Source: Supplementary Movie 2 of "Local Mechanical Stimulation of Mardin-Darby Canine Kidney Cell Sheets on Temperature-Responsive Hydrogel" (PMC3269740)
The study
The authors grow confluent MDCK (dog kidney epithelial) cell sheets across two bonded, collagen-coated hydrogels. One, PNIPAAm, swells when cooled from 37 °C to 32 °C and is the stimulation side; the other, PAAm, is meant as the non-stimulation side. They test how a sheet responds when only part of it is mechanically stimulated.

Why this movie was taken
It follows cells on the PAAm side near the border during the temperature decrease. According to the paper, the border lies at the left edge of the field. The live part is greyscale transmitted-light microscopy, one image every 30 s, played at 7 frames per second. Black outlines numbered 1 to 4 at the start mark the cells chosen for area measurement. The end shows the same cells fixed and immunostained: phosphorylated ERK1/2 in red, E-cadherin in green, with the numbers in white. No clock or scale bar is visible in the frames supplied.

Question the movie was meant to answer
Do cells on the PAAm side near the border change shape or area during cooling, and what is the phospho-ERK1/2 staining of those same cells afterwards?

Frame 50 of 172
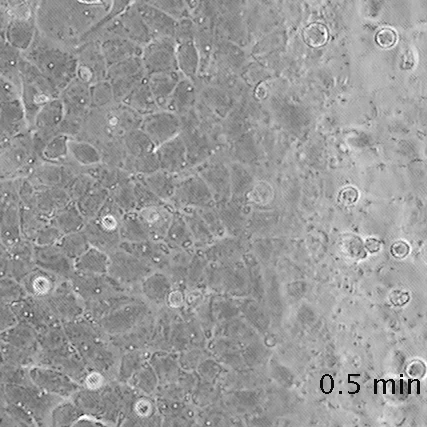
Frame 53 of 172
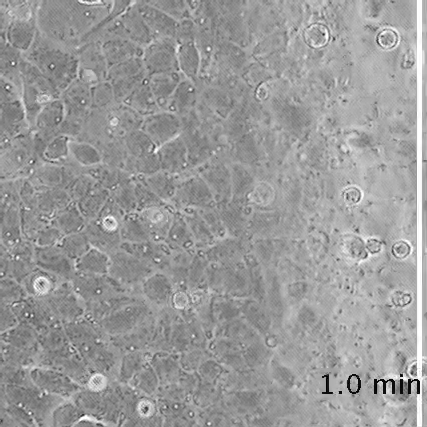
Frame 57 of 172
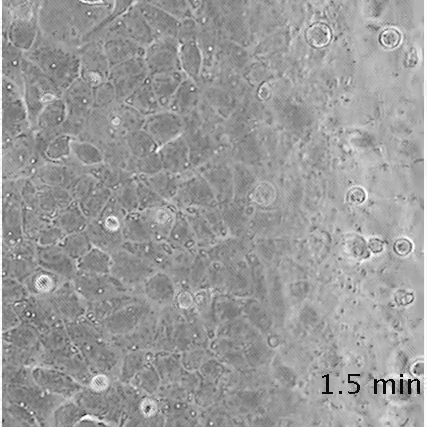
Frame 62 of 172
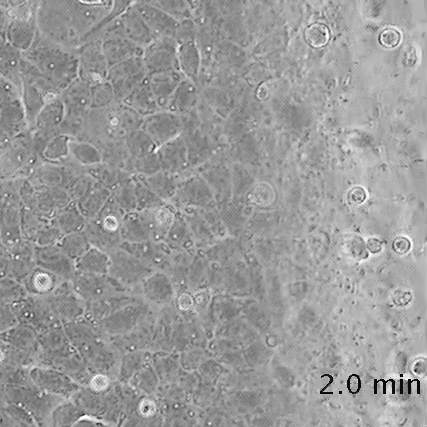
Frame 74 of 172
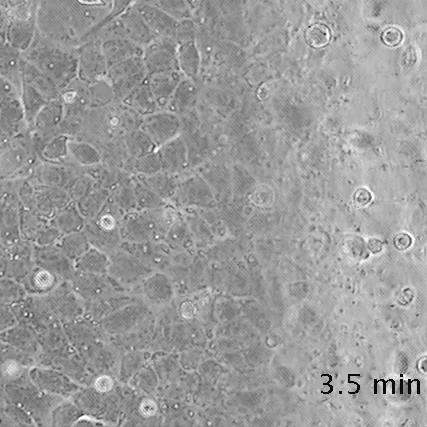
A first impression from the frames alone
The strain axis is not the one simple bonding to a swelling gel predicts. Two gels bonded along an edge must share their strain parallel to that edge, and an expanding neighbour would be expected to push the PAAm and shorten it perpendicular to the border. The sheet shows the opposite: almost no parallel strain and steady perpendicular lengthening. There is also no visible parallel contraction, as a freely pulled incompressible gel would show. One guess is that the PNIPAAm thickens and lifts the border, drawing the PAAm surface out as a ramp. Another is that the field lies beyond the zone of parallel strain, with the gel held laterally by its base. Either would make this a distinct stimulus from the PNIPAAm side, not a weaker copy of it.

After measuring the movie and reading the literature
Cell sheet lengthens only across the gel border
In the one movie available, the cell sheet on the supposedly unstretched gel appears to lengthen by almost 3% across the border with the swelling gel and hardly at all along it, but whether the cells are really stretched or the surface only changes its tilt was not tested.

What cannot be tested comes first. This movie has no height data and no beads in the passive gel, so whether the cells are stretched or the surface merely tilts remains open, as does the cause. There is one movie of one sheet.

Within it, the displacement is clear. By 9.5 min the sheet is 2.8% longer across the border and 0.3% longer along it. Lengthening across the border appears in 19 of 19 time steps and 31 of 31 non-overlapping tiles, and exceeds the strain along the border in 30 of 31. Strain along the border is positive in 16 of 31 tiles, so it has no consistent sign. A synthetic stretch is recovered. Leaving out the border side still gives 2.6%. In Movie 1, on the swelling gel, both axes grow, to 13 and 18%.

Several measurements complicate the picture. Two steps that look like refocusing contribute 0.62 of 2.6 points, about 0.4 more than usual. The strain peaks mid-field and does not rise towards the border. Around three of the four outlined cells the area gain is only 1.0-1.9%. The sharpness test for a flattening ramp was negative but confounded by debris.

One premise needs correcting. The movie mirrors Fig. 7, so the border is near the right edge, and Fig. 7C places it inside the field. Some of the right strip may be the swelling gel.

The first reader's surprise is weaker than it seems. Bonded edges must share parallel strain, and near zero on both sides would do. The paper says that swelling along the bond is restrained and that nearby passive gel deforms slightly, mainly in height. The slab was not tightly anchored, so the swelling gel need not push its neighbour. A thickening border that deforms the passive surface fits, as inference. Lifting a flat surface would shorten its projection, so a lift requires some true stretch; a pre-existing ramp that flattens would not, and remains the main rival.

The area change is hidden in the roughly 10% scatter of Fig. 7E. All seven figures were opened; Fig. 5 has no slope across the border. The nearest paper is the source itself; only the axis-resolved number is new, and limited searches found no other. If the strain is real, it is a caveat to calling these cells unstretched. It does not show a distinct stimulus, nor that strain caused the ERK signal. A height map with beads in both gels would decide.

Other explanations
1) PROJECTION: a ramp left by collapsed PNIPAAm flattens on cooling and lengthens the projection without stretching cells. For: cell borders on the border side look blurred from time 0; the paper reports z deformation. Against: sharpness does not improve at x 200-260 (5.50 to 4.72) or 260-320 (4.75 to 4.19); strain persists at x 20-200. The sharpness measure is itself weak: it scores x 320-400 (6.11) like x 80-140 (6.13) because of debris. Likelihood 0.28. 2) FOCUS OR REFRACTION PARALLAX: for, the two large steps and a dip in exx near x 270 beside the brightness step; against, the other 17 steps carry about 2.0 of 2.6 points. Likelihood 0.14 as main cause; probably a minor contributor. 3) MAGNIFICATION OR ONE-AXIS RESIZING: eyy near zero excludes isotropic scaling; a resize would be uniform, and it is not. Likelihood 0.03. 4) CELL MOTION OR PULL THROUGH THE SHEET instead of the gel: not separable without beads in the PAAm. Likelihood 0.05. The first reader's base-held alternative is weakened by the poor anchoring and by the border lying within the field in Fig. 7C.

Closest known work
NEAREST: PMC3269740 (source, opened): same experiment; reports parallel restraint and z deformation. What is left as new is only a number: about 2.8% across and 0.3% along the border in one sheet, where the paper saw no deformation. PMC7841157 (opened, passages): patterned in-plane growth turns gel sheets into 3D shapes; shared principle, no cells and no edge strain measured in the passages read. PMC7892579 (opened, passages): model of ERK waves and MDCK mechanics in wound healing; relevant to why strain could matter. PMC6190308, PMC4750031 (not opened; search openings): bilayer gels that bend, stacked and not edge-bonded. Ten searches found no strain measurement in a passive gel beside an edge-bonded PNIPAAm gel; that is a limited search of open papers.

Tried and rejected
Isotropic magnification: rejected, eyy near zero. Repeated frames as cause: rejected. Effect confined to the dim border side: rejected, 2.59% at x 20-200. Sharpening of the border side as a sign of ramp flattening: not found, but the measure is confounded by debris and has no height calibration. Strain gradient towards the border: not found; mid-field peak. Area of all four outlined cells: only 3 of 4 separated, one fit at one time failed. First tracking of Movie 1 failed from stage shifts and was redone. Direct test of tilt: cannot be run. Distance in micrometres: no scale bar in the movie, so not given.

